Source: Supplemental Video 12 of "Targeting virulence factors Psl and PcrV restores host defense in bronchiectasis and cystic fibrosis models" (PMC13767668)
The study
The authors place P. aeruginosa embedded in agarose beads into mouse lungs to model long-lasting infection, film immune cells in the lungs of living, anaesthetised mice by spinning-disk confocal microscopy, and test antibodies against bacterial virulence factors.

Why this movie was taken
It is the 168-hour (7-day) time point of a series on neutrophil behaviour after bead infection. The mouse is a Catchup reporter, whose neutrophils express tdTomato (red). P. aeruginosa beads are green and circled with a white line. Alexa Fluor 488 anti-Ly6G antibody was injected into the tail vein 10 minutes after recording began; neutrophils reached by it in the vasculature should appear yellow (red plus green), while those in lung tissue should stay red. Single panel; the printed clock runs from 0 to about 30.5 min, counted from the start of recording. A colour bar labelled Time is also printed. Scale bar 100 µm.

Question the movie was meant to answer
At 7 days after infection, where are the neutrophils, in lung tissue or in the vasculature, and how do they move and lie relative to the bacteria?

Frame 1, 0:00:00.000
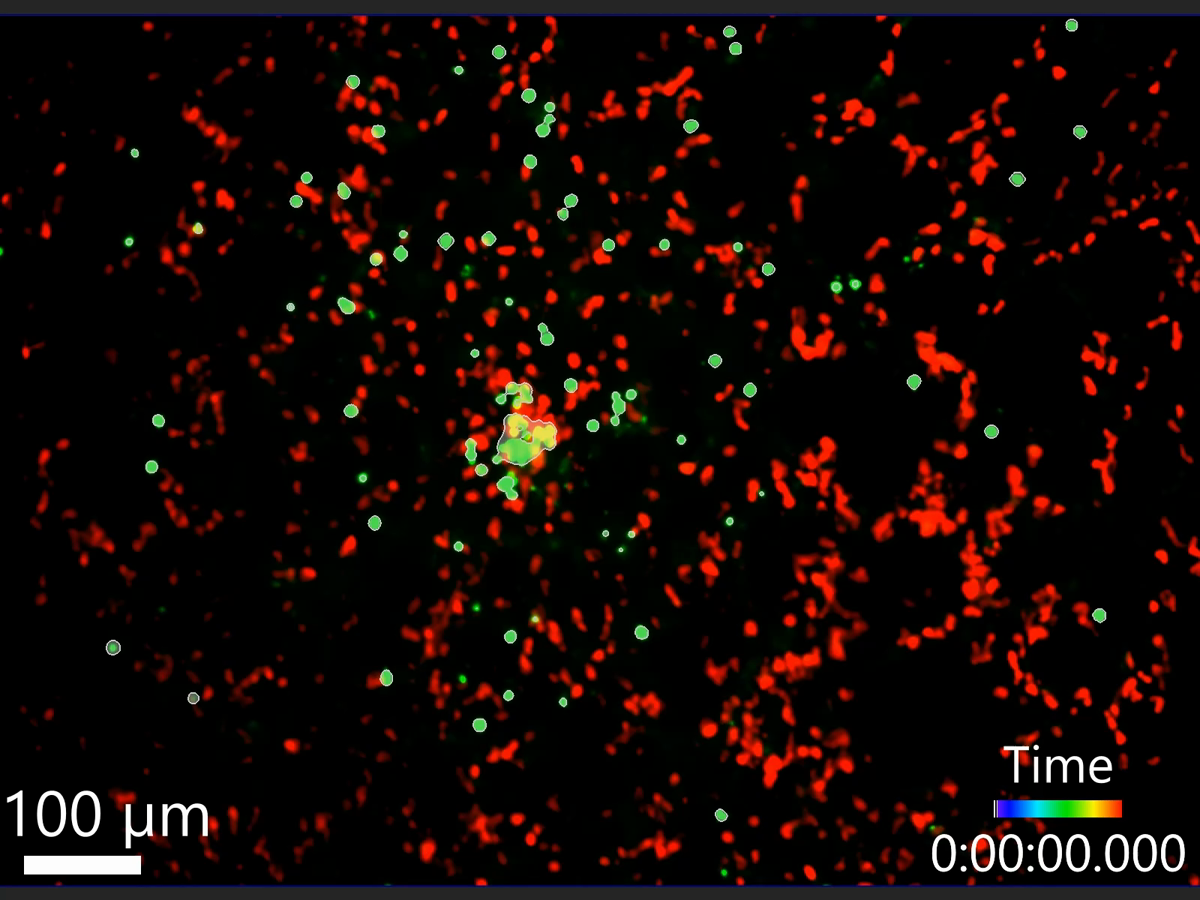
A mouse lung is holding a week-old *Pseudomonas* infection, with abundant neutrophils around bacteria that have not been fully cleared. The lung's gas-exchange surface is air sacs separated by thin septa packed with capillaries. Neutrophils normally squeeze through these vessels slowly, so even a healthy lung holds a large intravascular pool. During infection, chemoattractants and activated endothelium draw some across the wall into the tissue and airspaces. Agarose shelters the bacteria from clearance, which can keep that recruitment going.

Here tdTomato neutrophils fill the field. On one side they line up as elongated cells and chains around dark, rounded gaps, probably septa bordering airspaces. Around the central bacterial cluster, about 50 µm across, many are rounder and separate, and some overlap the bacteria, suggesting close contact or engulfment, though projected depth could mimic this. Dozens of outlined bacterial foci, about 10 µm or less, lie scattered beyond it, many with no neutrophil touching them.

tdTomato alone cannot tell vascular from tissue neutrophils. Anti-Ly6G, given at 10 minutes, should first coat the cells that blood reaches. Because it shares the bacteria's channel, the double signal already present at the cluster is the pre-antibody baseline, not vascular labelling.

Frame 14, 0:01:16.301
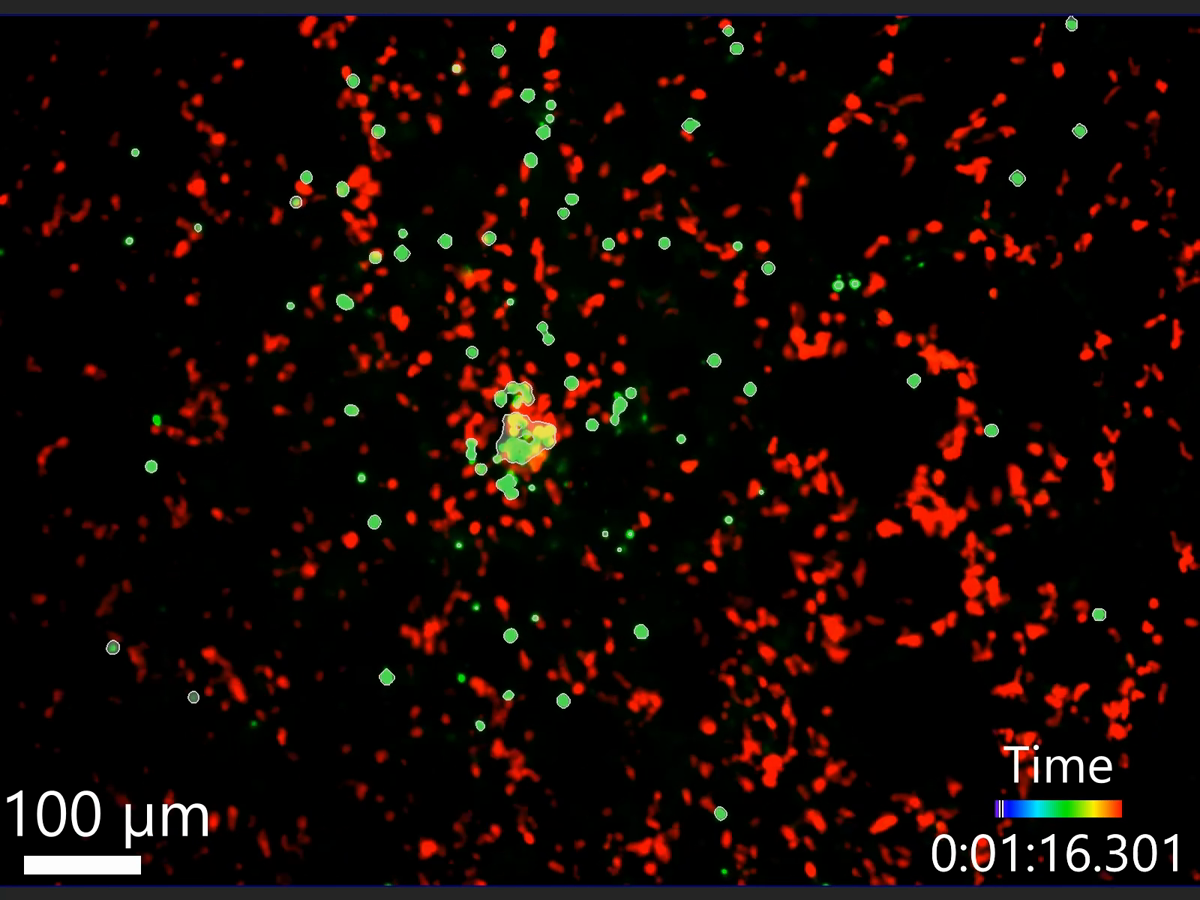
Many neutrophils are changing places within seconds, while those at the bacterial cluster largely stay. Across the lung, individual tdTomato cells disappear from some spots and appear in others, yet the bacterial foci barely shift, so breathing or tissue drift cannot explain most of the exchange. Many positions are already different within about 15 seconds. If cells moved a body length or more in that time, they exceeded typical neutrophil crawling (roughly 10-20 µm/min), so blood flow is probably carrying them through capillaries in hops and pauses. Identities cannot be followed reliably, and movement in depth may contribute.

Some neutrophil chains bordering the dark airspaces persist, perhaps cells held in septal capillaries or tissue. Double signal at the central cluster also stays in place, consistent with retained or phagocytosing neutrophils. At one isolated focus the neutrophil overlap fades, which suggests passing proximity rather than lasting engagement. Antibody will have to test which cells are vascular.

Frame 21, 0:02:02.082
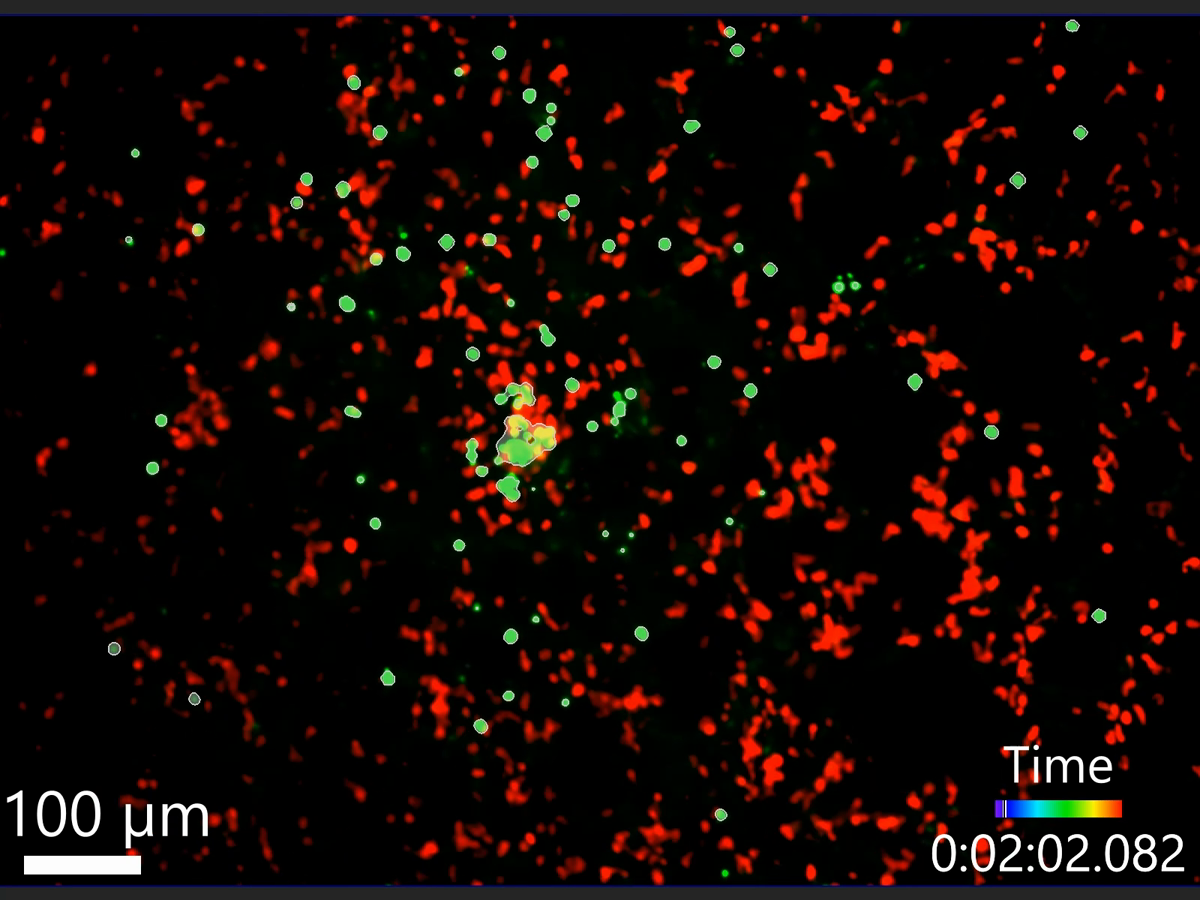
Neutrophil traffic continues across the lung, with no net build-up at the bacteria over these 46 seconds. Around the central cluster, tdTomato cells keep a loose collar that stays about the same width, and the double signal persists in the same part of the cluster. This looks more like an established, retained population than a fresh swarm, although swarming elsewhere develops over minutes, so the interval is too short to exclude slow recruitment.

Away from the cluster, mobile and stationary neutrophils share the same regions. Many positions turn over between time points, while a clump beside one airspace and some single cells hold their place throughout. Pausing in narrow capillaries could produce both behaviours, since known neutrophil transit times range from seconds to many minutes. Staying still therefore does not prove that a cell is in tissue.

Neutrophil overlap at small bacterial foci comes and goes, while the foci themselves mostly stay put, again favouring brief proximity over lasting capture there.

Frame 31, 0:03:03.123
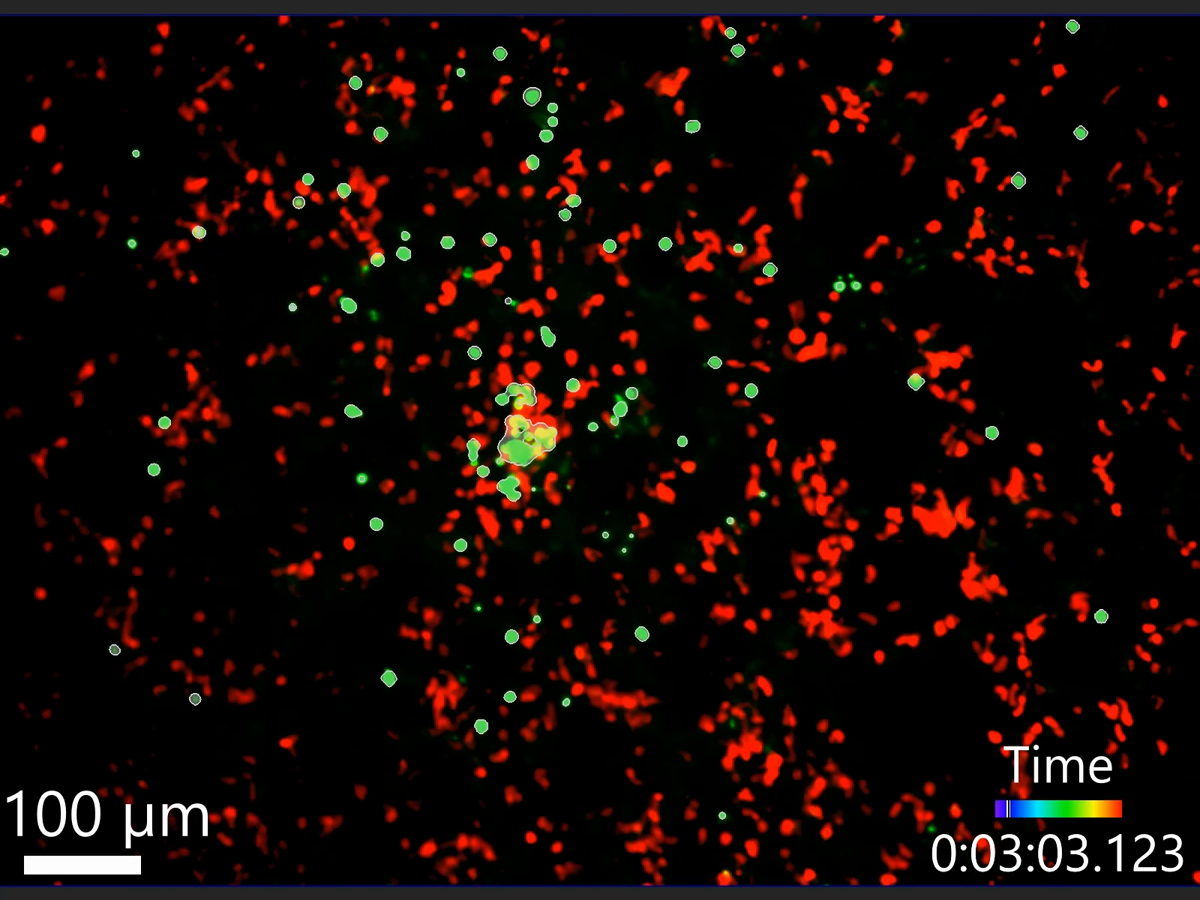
Neutrophils in the septa keep regrouping while the population at the bacterial cluster holds its ground. Beside one large airspace, tdTomato cells briefly line up as a curved chain along its edge, which then breaks up. The dense clump near its lower border has kept its place since the first image, and by the end a neighbouring group forms a looser column. Forming and dispersing within tens of seconds fits transient crowding in septal capillaries better than crawling through tissue, though a partial focus shift could exaggerate it.

Each new image, about 10 s apart, shows roughly a third of the neutrophil area away from the cluster in a new place, so cells can move a body length or more in that time. Pauses shorter than this cannot be seen, because some clock steps repeat the same image. A few cells beside the airspaces stay throughout.

At the cluster, the neutrophil collar and double signal persist with no clear accumulation, so there is still no sign of a new swarm. One focus at the airspace edge newly overlaps a neutrophil, but contact or capture cannot yet be distinguished from projection.

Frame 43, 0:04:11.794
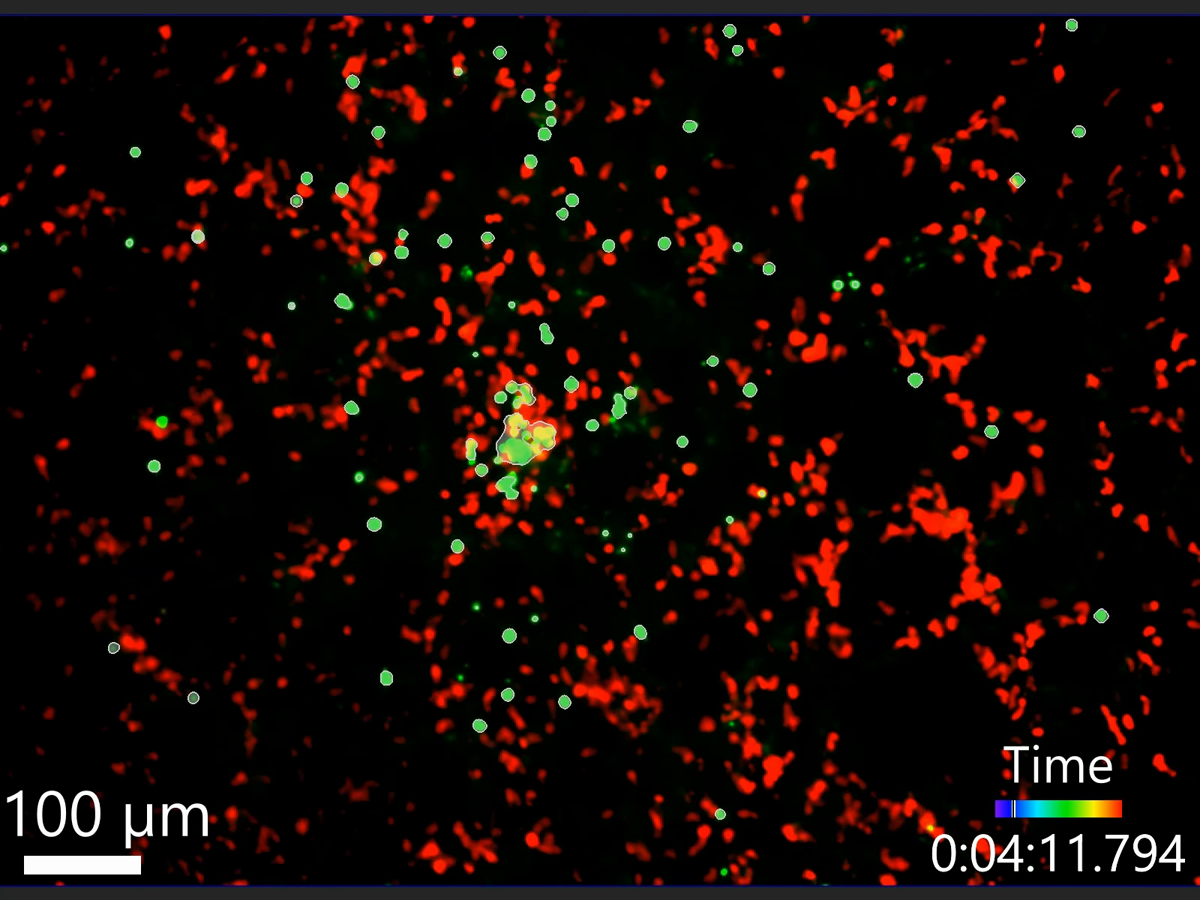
Neutrophils stay crowded in part of the septal network while traffic continues around them. A dense tdTomato clump between two large airspaces has held its place since the first image; by about 3:26 it joins neighbouring clumps into an arc, which keeps its general course to 4:11 even as cells along it rearrange. That is longer-lasting than the chain that broke up earlier. Slow or blocked capillary passage, adhesion to activated endothelium, or cells already in the septal tissue could each explain it, with the fixed core the likeliest part to be adherent or in tissue. Antibody has not yet been given to separate these.

The airspace-edge focus that had just gained a neutrophil is clear of it again, so that overlap was brief. A small focus up and to the side of the main cluster, beside a dense neutrophil group, instead shows double signal through most of the interval, as it has from the first image. This hints at more sustained contact or uptake, though overlap in depth remains possible.

At the main cluster, the neutrophil collar and its double-signal region persist without net growth, which again suggests a retained population.

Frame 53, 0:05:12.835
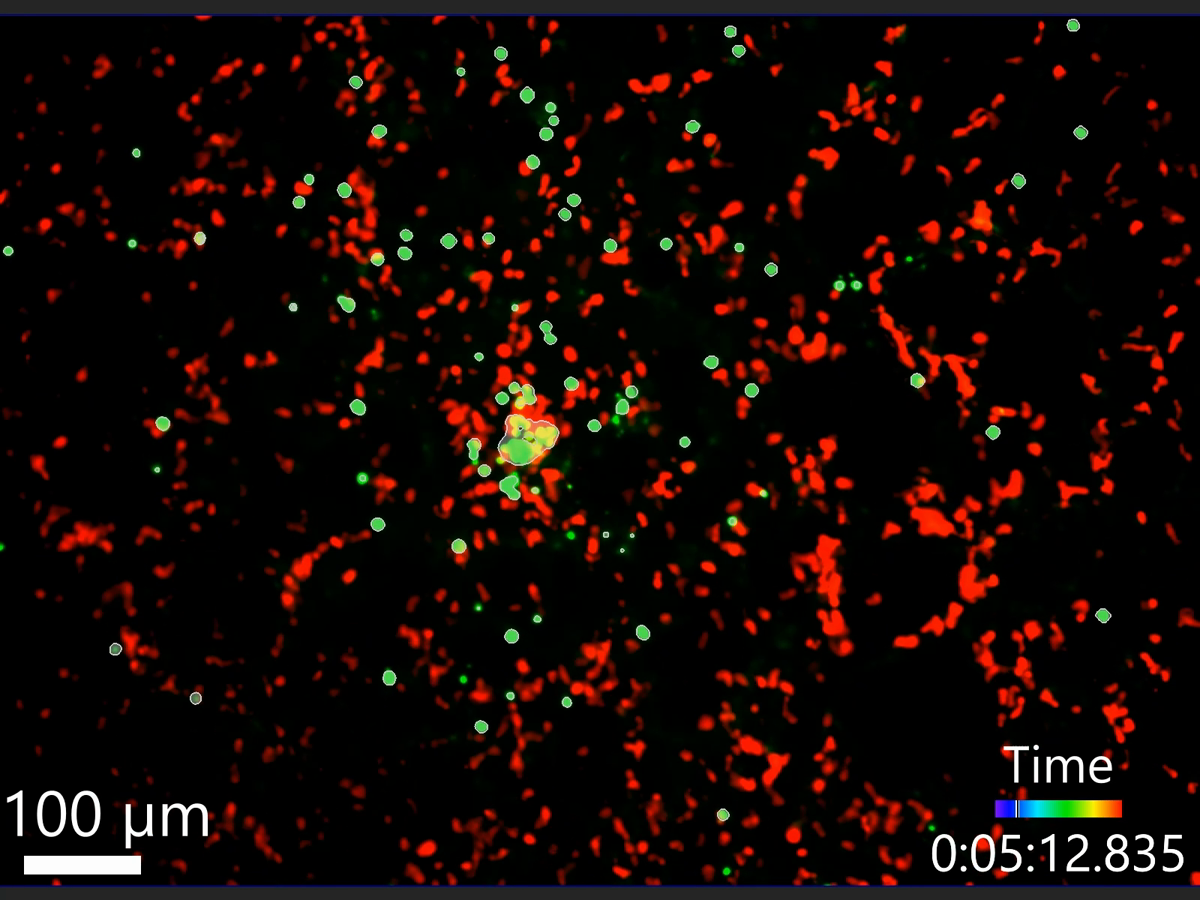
Neutrophils are still passing through the septa, but some sites keep holding them. Along the large airspaces, the column and the clumps of the arc persist for another minute, although their links loosen as cells rearrange. Crowding that lasts while its members shift suggests a local bottleneck or adhesive stretch of vessel, but tissue-resident neutrophils remain possible.

Elsewhere, neutrophils line up at new sites. A dense group above and to the side of the bacterial cluster thins within about 15 seconds. From about 4:27, narrow, elongated cells extend into a file along the septum between the two upper airspaces, and it is still there at 5:12; near the end, another curved chain appears on the opposite side of the cluster. These shapes fit neutrophils squeezed in single file through small vessels.

The collar and double signal at the main cluster show no net growth. The small focus beside the dense neutrophil group keeps its double signal at most time points, which strengthens the case for sustained contact or uptake there, though overlap in depth is not excluded.

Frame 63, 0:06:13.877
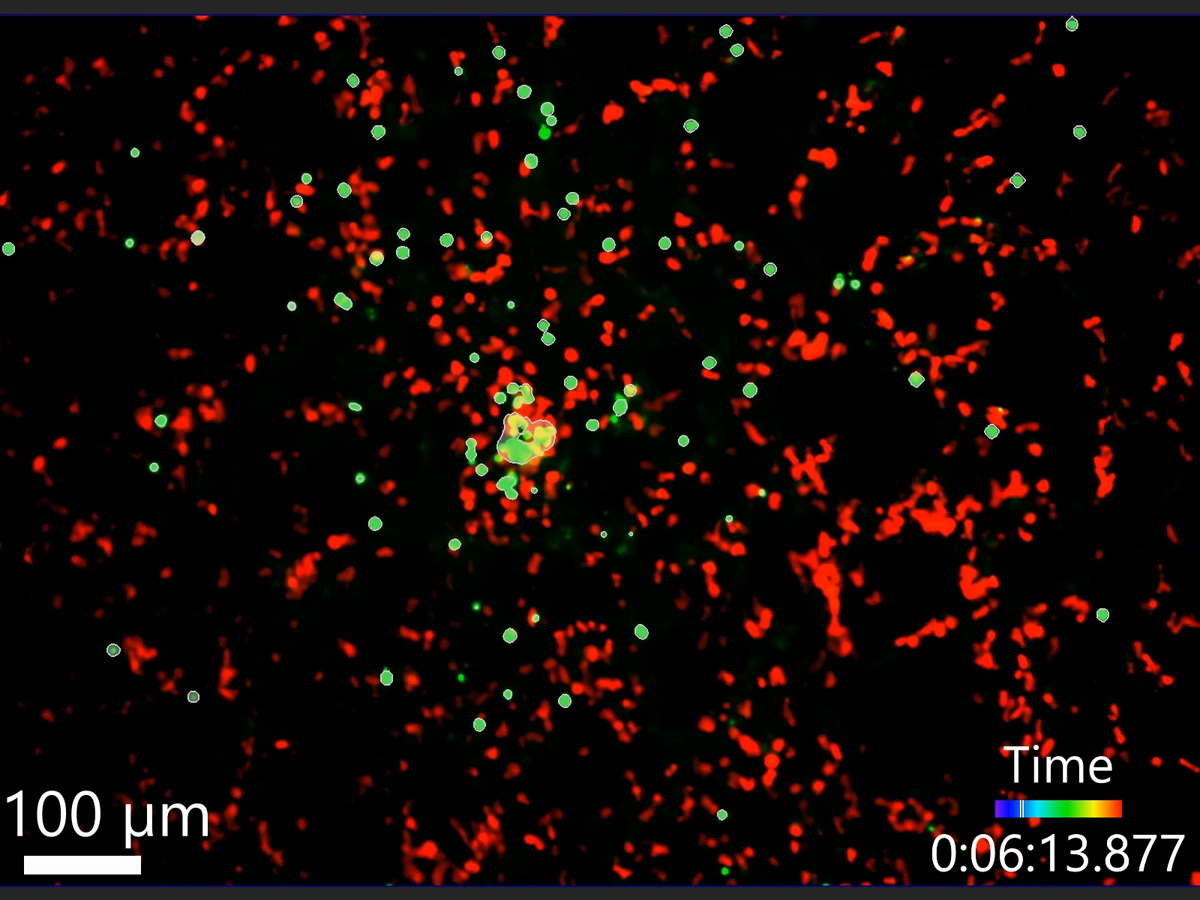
Neutrophils in the septa redistribute again, while two crowded sites beside the large airspaces hold for another minute. The column and the arc persist, and tdTomato cells now nearly bridge them. By contrast, the clump above the upper airspace breaks up, and smaller, separated cells come to outline much of that airspace. This fits cells spreading through its surrounding capillaries, though a focus shift could reveal cells already there. The curved chain on the opposite side of the bacterial cluster persists, then shortens into a compact group.

The small focus beside the dense neutrophil group keeps its double signal even as that group thins toward the end. Passing traffic therefore explains the signal less well than a neutrophil held against, or containing, bacteria. Other foci gain or lose overlap within seconds. The main cluster's collar and double-signal region show no net growth, so retention without a new swarm still fits. Antibody has not yet been given.

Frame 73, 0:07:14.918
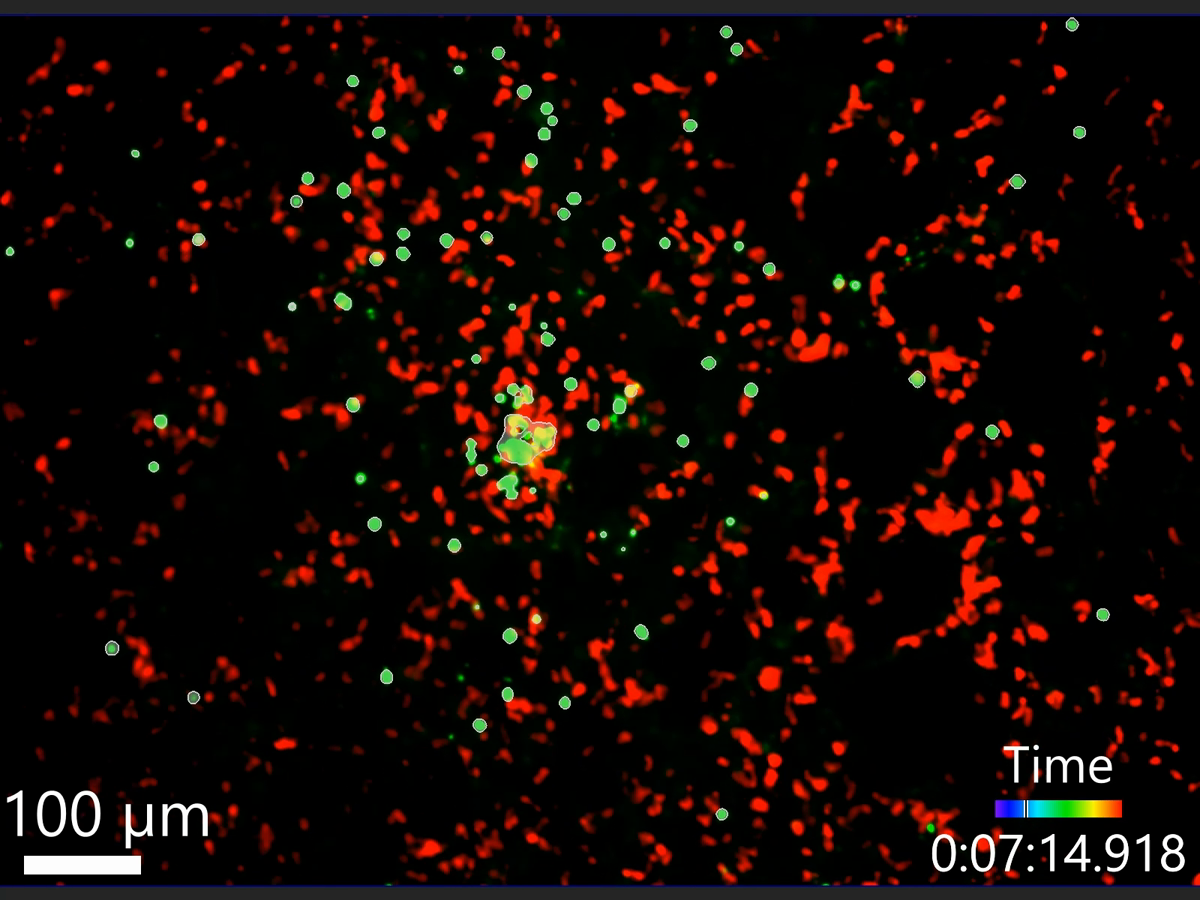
One of the long-held neutrophil crowds in the septa now breaks up, while the other persists. The column beside the lower airspace is a dense mass from 6:13 to 6:29, then thins by about 6:44 and ends as smaller, separate clumps. Such quick loss after minutes of holding suggests reversible obstruction or adhesion in capillaries and makes fixed residence in tissue less likely for many of these cells, although a focus shift may contribute. The arc on the airspace's other side keeps its general course, with its dense core unmoved.

Around the upper airspace, neutrophils form a beaded chain along the upper border at about 6:29, which breaks up as a file and then a clump appear along the lower border, again suggesting changing capillary occupancy.

The main cluster keeps its double signal; neutrophils look denser just above it by the end, too briefly to call recruitment. A small satellite focus beside it also stays double-positive, consistent with sustained contact or uptake, whereas another focus gains overlap only at 6:44.

